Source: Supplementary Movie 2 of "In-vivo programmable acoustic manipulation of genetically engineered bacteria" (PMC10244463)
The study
The authors engineer E. coli BL21 to make gas vesicles, sub-micron gas-filled structures that change how a cell responds to sound, and test how these bacteria behave under focused ultrasound from a 3 MHz, 64-element (8 × 8) array whose focus can be moved electronically.

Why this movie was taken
It is the live-animal part of the work. Bacteria stained with the red membrane dye DiI are injected into the tail vein of anaesthetised BALB/c mice, and vessels in the back skin are filmed by fluorescence microscopy through a dorsal window chamber. It is a compilation. The opening layout has control E. coli without vesicles (left) and vesicle-making GVs@E. coli (right), with 0 s and 180 s stills below; it is labelled 30x speed, scale bar 100 µm. Other sections cover vessels of different diameters and a focus moved along programmed paths. In the matching figures, yellow arrows mark blood flow, green arrows the translation direction and dotted circles the focal zone. Timing of the later sections is not known here.

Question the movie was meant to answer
What do circulating bacteria with or without gas vesicles do in living vessels when focused ultrasound is applied, and does moving the focus change this?

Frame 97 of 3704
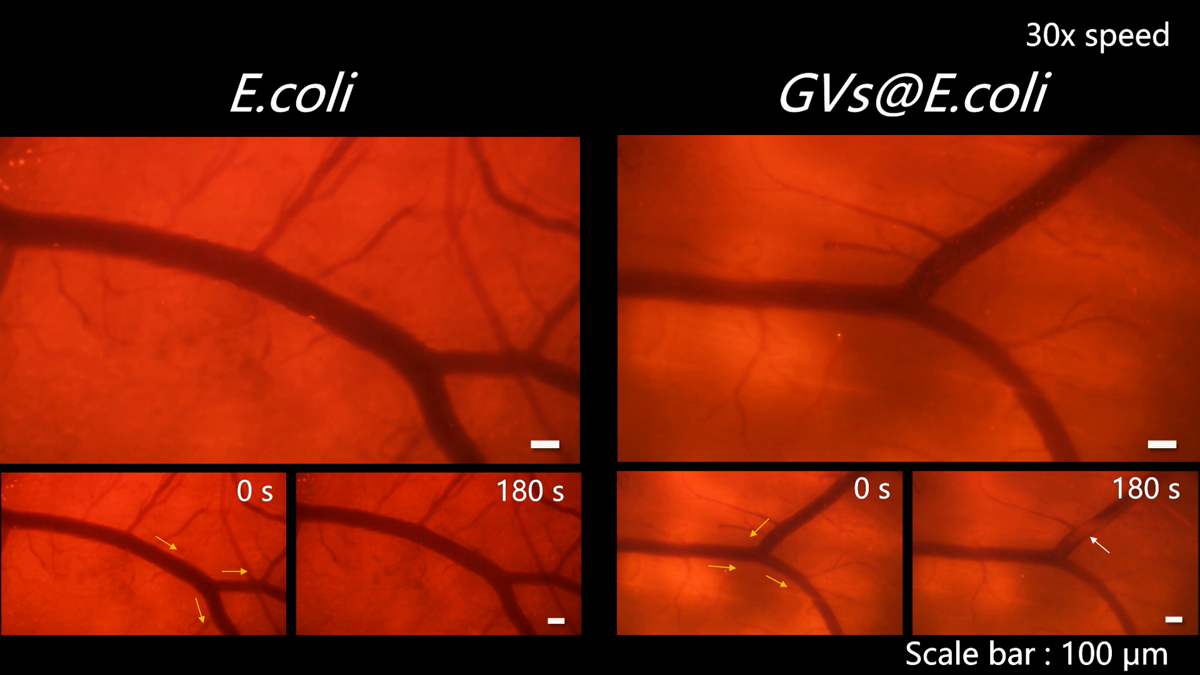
The system is the living microcirculation of mouse back skin, carrying injected bacteria. Blood fills the vessels, and its haemoglobin absorbs light, so they stand dark against the glowing tissue; the larger ones are roughly 80 to 130 µm wide here. Per the arrows, the control vessel divides into two branches, whereas in the GVs@E. coli field two vessels join and drain through a third, a venule-like confluence. Flowing plasma and red cells normally drag micron-sized bacteria along and shear them off the wall. Gas vesicles are protein-shelled and gas-filled, so they make a cell lighter and more compressible than plasma. Ultrasound should therefore push such a cell differently from a plain one, and the experiment asks whether that force can hold it against flow.

Both networks now look intact and blood-filled. DiI marks bacterial membranes, and a few bright specks lie within the inflowing upper branch of the GVs@E. coli field, probably single cells or small clusters; one frame cannot show whether they are moving or held. The control lumen looks almost empty of signal, apart from a spot at the vessel edge and some specks outside it. No dense accumulation is visible in either live view, though the 180 s still has an arrow on that same upper branch.

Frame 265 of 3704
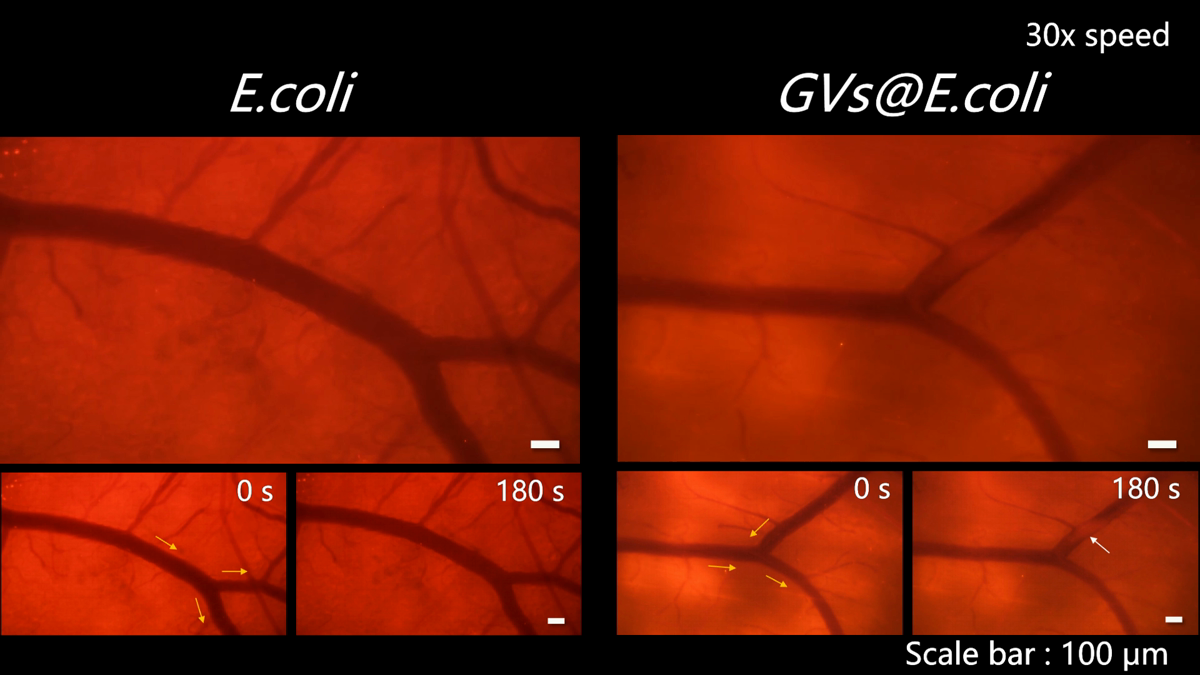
The gas-vesicle bacteria are probably being held against the flow in the inflowing upper branch, just upstream of the confluence. The lumen there lightens in two steps: a faint pale stretch appears early and lingers, then a distinct patch about 0.2 mm long brightens over the last quarter of the interval, at the place arrowed in the 180 s still, and levels off. DiI from many packed cells would produce this, as acoustic force on their compressible bodies outweighs drag and arriving cells add to the cluster. Local loss of light-absorbing red cells could also lighten the lumen, and both may contribute as a cluster displaces blood.

Dark blood still borders the patch and fills the vessels beyond it, so the blockage is probably partial, though flow itself cannot be judged here. The control lumen remains dark along its length, consistent with plain bacteria washing through. Both fields dim overall, probably by bleaching, which cannot explain a local brightening.

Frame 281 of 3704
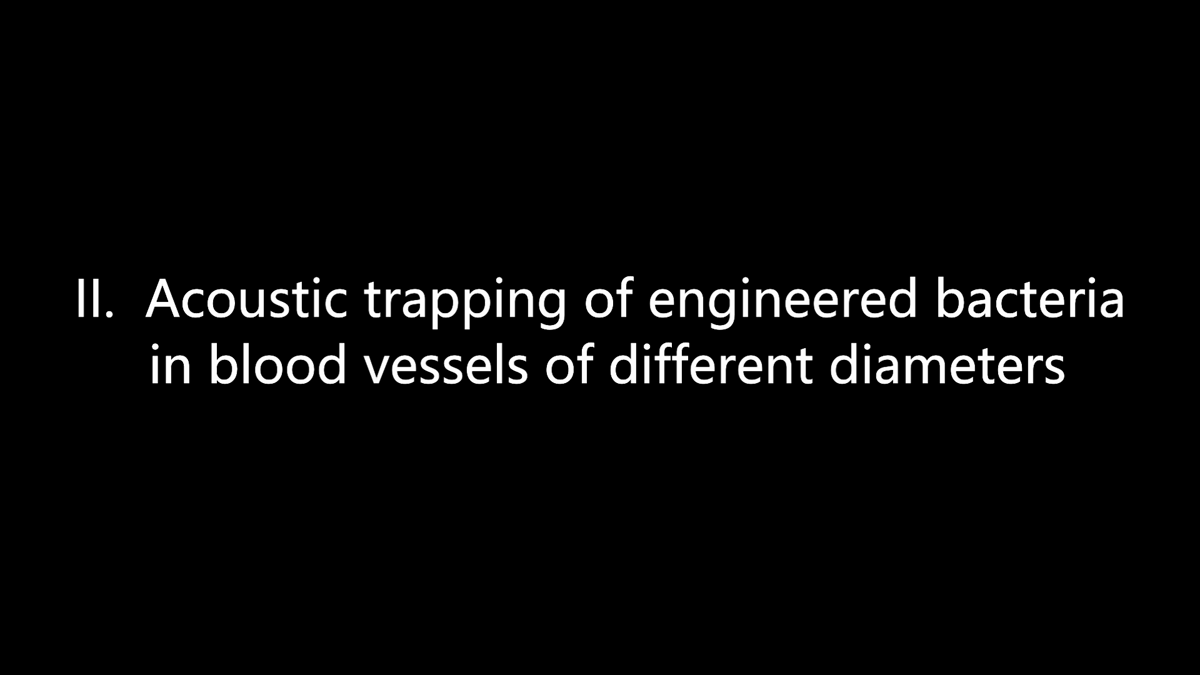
No living tissue is in view: a title card ends the first comparison, so nothing shows whether the patch in the GVs@E. coli vessel dispersed or stayed after the ultrasound ended. The card calls the effect acoustic trapping of engineered bacteria, which matches the earlier reading but is the authors' interpretation rather than new evidence.

The next section asks how vessel diameter affects holding. A bacterium stays where acoustic force exceeds drag, and drag rises with local flow speed. In microvascular networks generally, wider vessels of a given type tend to carry faster blood but deliver more bacteria per second, while a narrow lumen needs fewer cells to fill. At 3 MHz the wavelength in tissue is about 0.5 mm, so the focal zone probably spans the whole width of vessels like those seen so far. Diameter would then act mainly through flow and bacterial supply. Arterioles and venules of equal width also differ in speed, so width alone may not predict accumulation.

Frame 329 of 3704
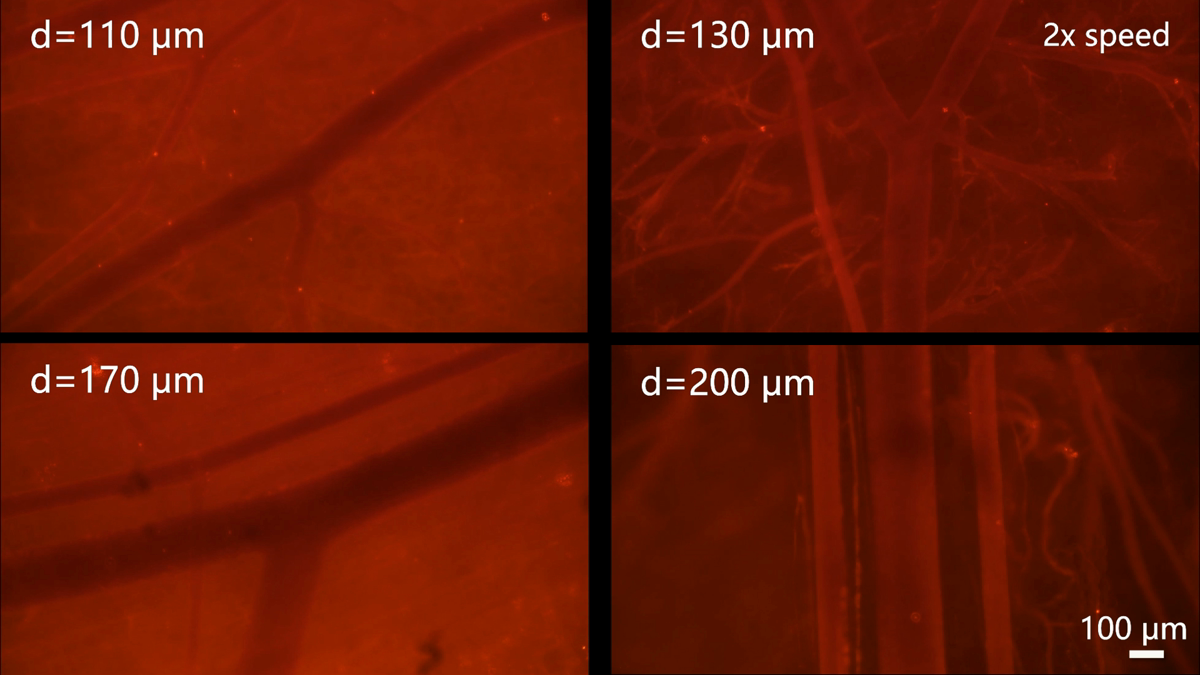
The system is now four separate vascular beds, labelled 110 to 200 µm, and none of the main vessels holds a dense bacterial cluster yet. Nothing marks whether ultrasound is on, so these probably show the state before trapping: flow carries the bacteria through, too dilute or too fast to resolve. The scattered bright specks lie mostly outside the main lumens and may be lodged cells or dye aggregates.

Dark blood against glowing tissue, as in the first section, holds for the 110 and 170 µm fields. In the 130 and 200 µm fields, the surrounding tissue is dimmer and many vessels, including fine branches, outshine it. DiI moving from bacteria or injectate into endothelial membranes could do this, as could label in the plasma. A trapped cluster must therefore appear as local brightening over time, not merely a bright vessel. The 130 µm trunk with its narrower, brighter companion resembles a venule–arteriole pair, so width and vessel type may both differ between fields.

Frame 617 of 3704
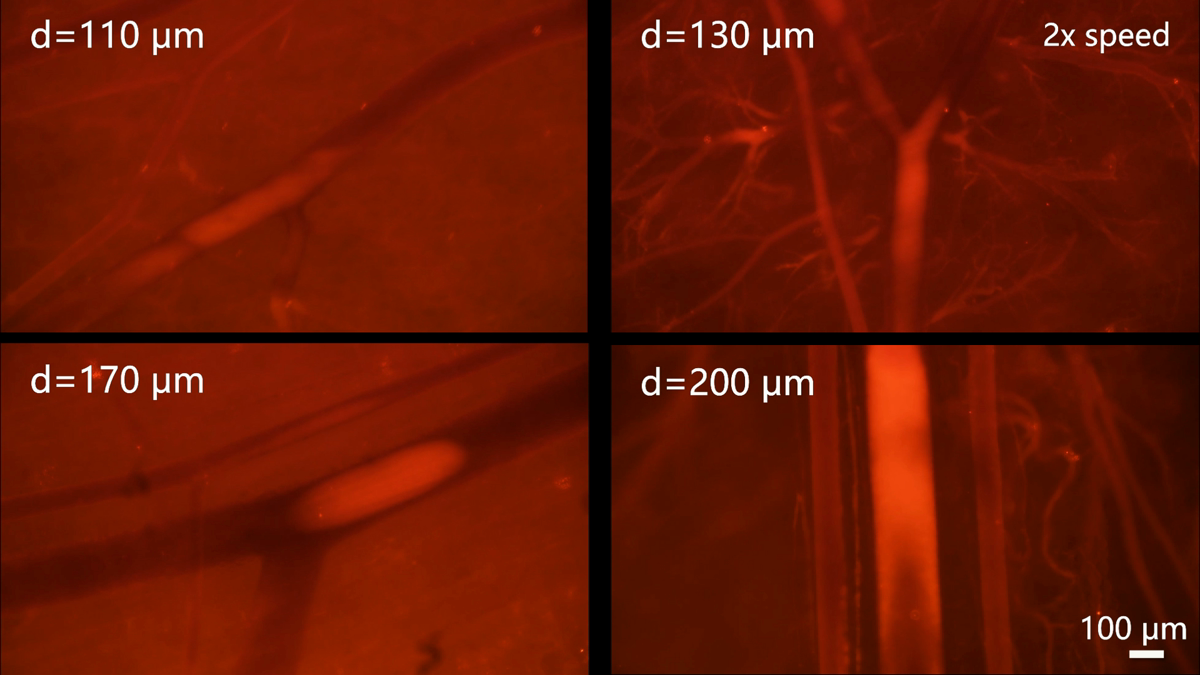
Bacteria, presumably the gas-vesicle strain, are now collecting in all four main vessels. The 130 and 200 µm lumens start to fill together, and the 110 and 170 µm clusters follow together, only a second or so later at 2x playback. Onset therefore does not follow width alone; local flow, bacterial supply or an unmarked ultrasound start could set the order.

The cluster in the 200 µm vessel outshines the surrounding tissue, so red-cell loss alone cannot explain it; DiI-labelled cells must be concentrating. The 110 µm cluster stays about 0.3 to 0.4 mm long, with a fainter second segment appearing late along the same vessel, while the 170 µm cluster grows from about 0.2 to 0.45 mm. Both remain within about one wavelength, consistent with holding in a focal zone. The 200 µm cluster starts near 0.3 mm, then extends in both directions beyond the view. Arriving cells may pile up against held ones, or some may escape downstream. Late on, a dark wedge opens at its lower end, perhaps blood eroding the core where flow is fastest. A narrow vessel beside it brightens early and then fades, probably from transient holding. In the 130 µm bed, signal reaches back into the branches, suggesting backing-up if they feed the trunk.

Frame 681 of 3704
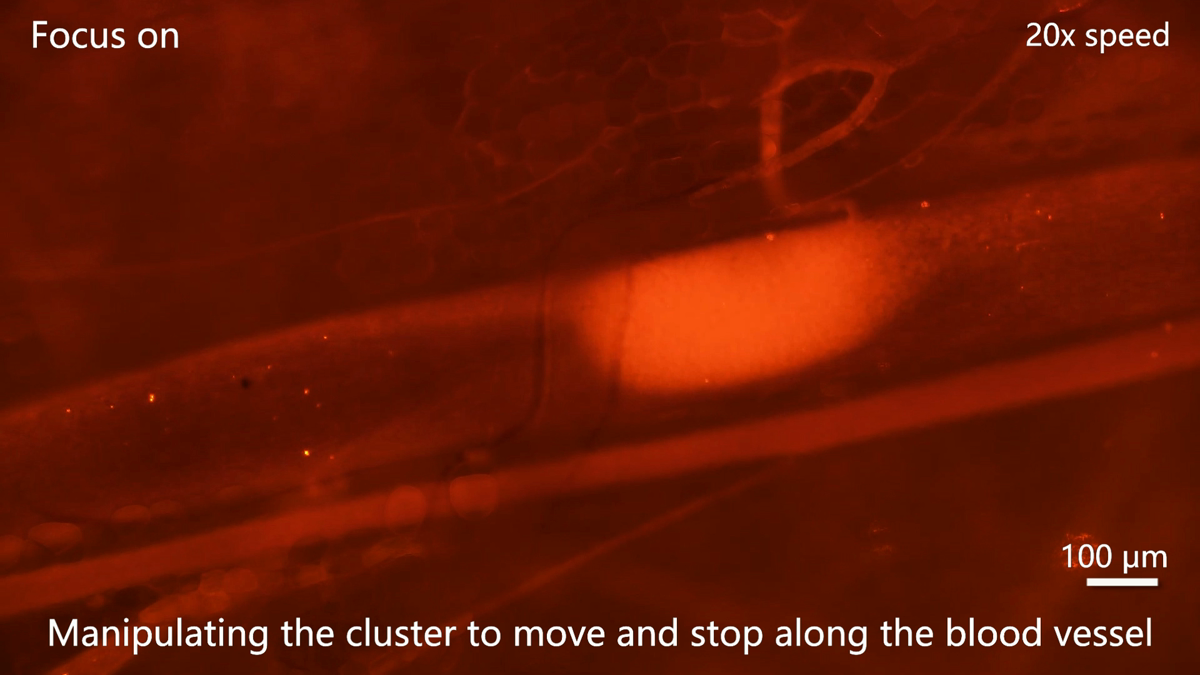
In a new vessel, with the focus labelled on, the bacteria are packing quickly into a dense cluster. At first only a faint, grainy haze marks the site; soon it becomes the brightest structure in view. At 20x playback this represents seconds, unless footage was cut. Such speed fits the focus collecting circulating gas-vesicle cells and is too fast for bacterial growth.

The cluster is about 0.45 mm long, again near one wavelength. At its densest it spans nearly the whole of this roughly 210 µm, probably venous, lumen, and toward its grainy end it tapers away from one wall, where dark blood remains. The dark strip beside the companion vessel lies outside the lumen. The grainy signal may be cells arriving or escaping; no arrow marks flow.

The narrow companion, probably an arteriole, does not brighten, perhaps because its faster flow outweighs the trapping force or it lies outside the strongest field. Thin dark vessels crossing the cluster remain visible, so they probably overlie it and still hold blood. The cluster has formed, but its announced movement has not yet been shown.

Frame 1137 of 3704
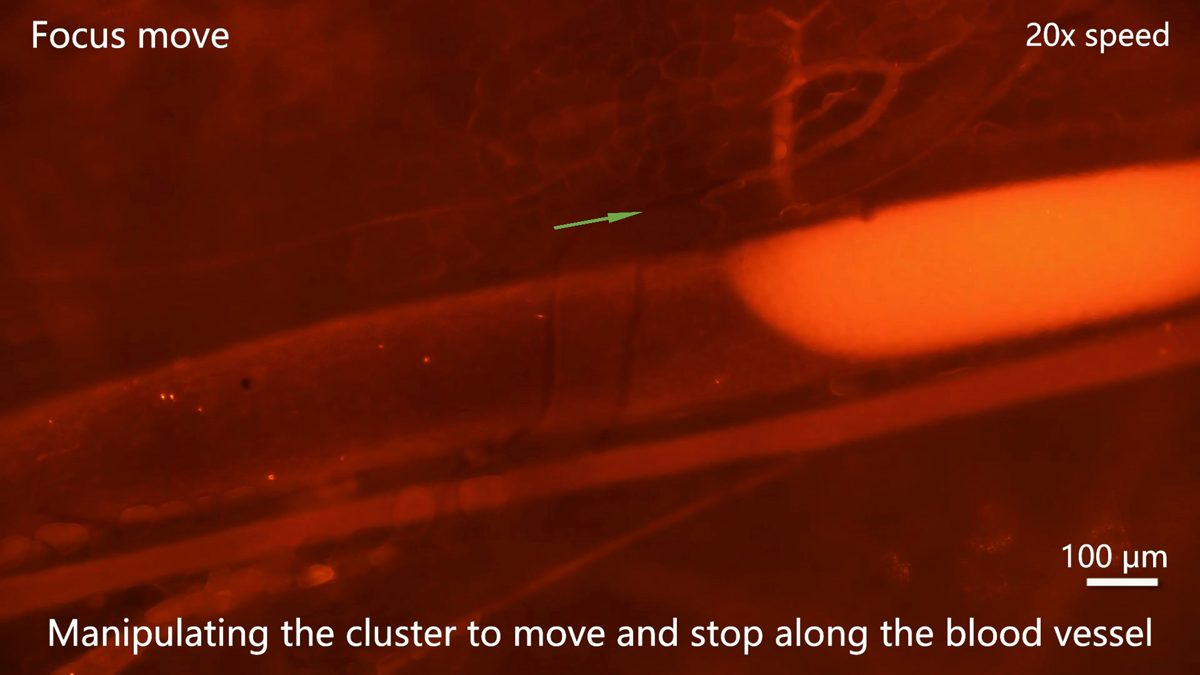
The gas-vesicle bacteria are now travelling as one mass with the focus, so the acoustic hold is movable. The cluster first lengthens to about 0.85 mm, so its size is not fixed at one wavelength; newly arriving cells probably pack onto it. It then shifts about 0.5 mm toward one end of the vessel, returns to its starting place, continues about 0.6 mm beyond it, and finally reverses by nearly a millimetre, holding through a labelled 30 s stop at each of the first three places. The crossing vessels stay put, so the bacteria moved, not the mouse or stage.

If blood still flows, one of these directions must be upstream, which drift alone cannot explain. Vacated lumen on one side turns dark again, so few cells stuck to endothelium and blood apparently refills it. On the other side a haze persists during the return, either shed or arriving cells; flow direction is unmarked. That haze spans about the cluster's width, so it fills the lumen beyond the held mass.

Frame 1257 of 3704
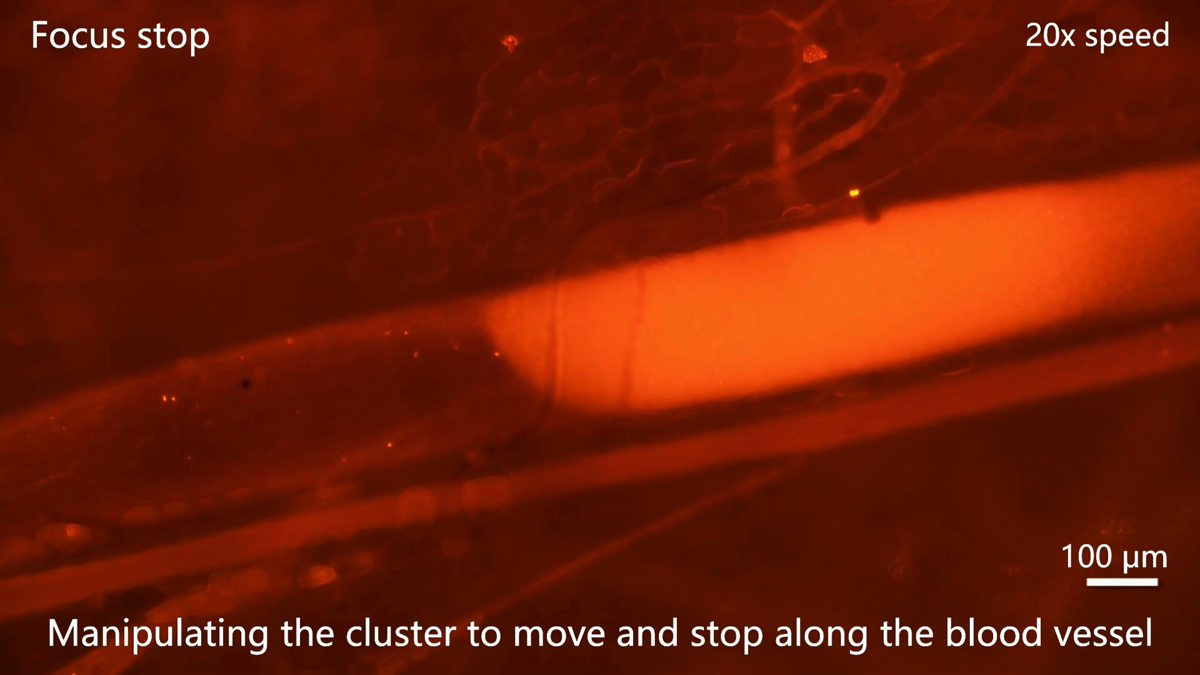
The focus first holds the gas-vesicle bacteria still, then tows them back as one mass. After a last short shift, the cluster's visible rounded end stays put through the labelled 30 s stop. Acoustic force therefore balances whatever flow pushes on it, without noticeable slippage. When the focus reverses, that end travels about 0.5 mm along the vessel, to where a second stop is labelled. The crossing vessels and surrounding fat-like cells keep their places, so this is again bacterial movement.

The cluster is still roughly 0.8 mm long and bright, so most cells probably came along, though its far end was out of view for much of this. It spans the lumen and may largely block it, which would slow local blood and reduce drag. The leading edge is sharp, whereas the trailing end fades gradually: cells there may lag in the weaker field, leak away or be newly arriving. The strip beside the companion vessel stays dark throughout, as expected outside the lumen.

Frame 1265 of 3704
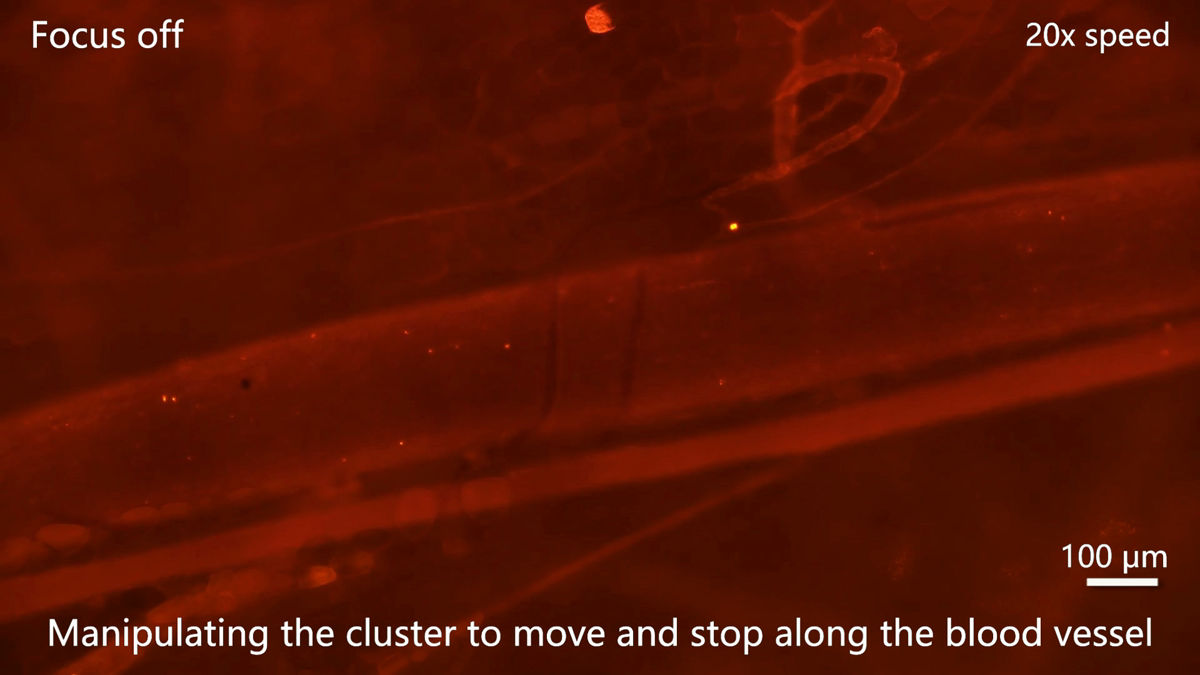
The gas-vesicle bacteria lose their hold when the focus is switched off, and blood sweeps the cluster away. Most of the packed lumen clears within about four frames, roughly 3 s of real time at 20x if the footage is uncut; such speed fits washout rather than bleaching. The last DiI signal lies toward the formerly faded end, strongest along both walls, as expected if fast blood clears the core first and slower wall layers lag.

Blood therefore runs from the cluster's rounded end toward its faded end. This means the final tow was upstream and makes that tail more likely shed cells than arrivals. A dark streak trailing downstream from a notch in the wall is probably unlabelled blood entering from a small tributary, consistent with a vein.

Soon the vessel is uniformly dark, leaving only scattered specks, several of them present before release. The bacteria thus formed no lasting plug or obvious wall coating; the hold was acoustic and reversible, and flow visibly resumed.

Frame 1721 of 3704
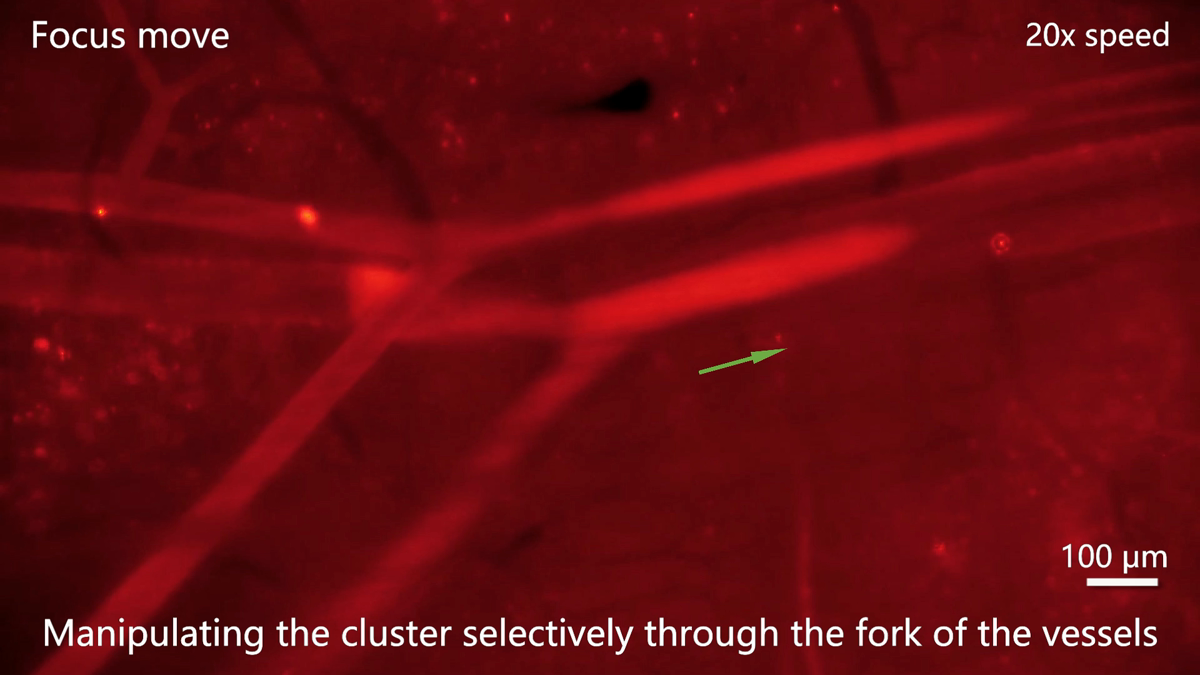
At a vascular fork, the gas-vesicle bacteria are being held as separate masses in several lumens at once and relocated as the focus sweeps. When ultrasound comes on, the narrower vessel brightens at its own fork, while the wider vessel gains only a faint spot in its straight-on branch. As the focus moves along the trunk, a dense cluster packs the wider trunk just beyond its fork and the branch spot becomes a small plug, then fades. After a leftward move, a branch cluster about 0.2 mm long is back.

The focus is next sent along the angled branch, but the trunk cluster only compacts into a rounded plug at the fork, about 0.2 mm long, and the angled branch gains diffuse haze. The held mass therefore does not follow the focus there; shedding or unmarked flow could be why. As the focus moves back along the trunk, the cluster stretches to about 0.5 mm, and the branch cluster shrinks to a remnant beside the crossing vessel. Some of its cells probably rejoin the trunk, but washout and new arrivals cannot be excluded.

The narrower vessel's bright segment also shifts with the focus, so it is probably held bacteria rather than stained endothelium. Narrow companions are therefore not inherently excluded from trapping, and one focus probably acts on both vessels.

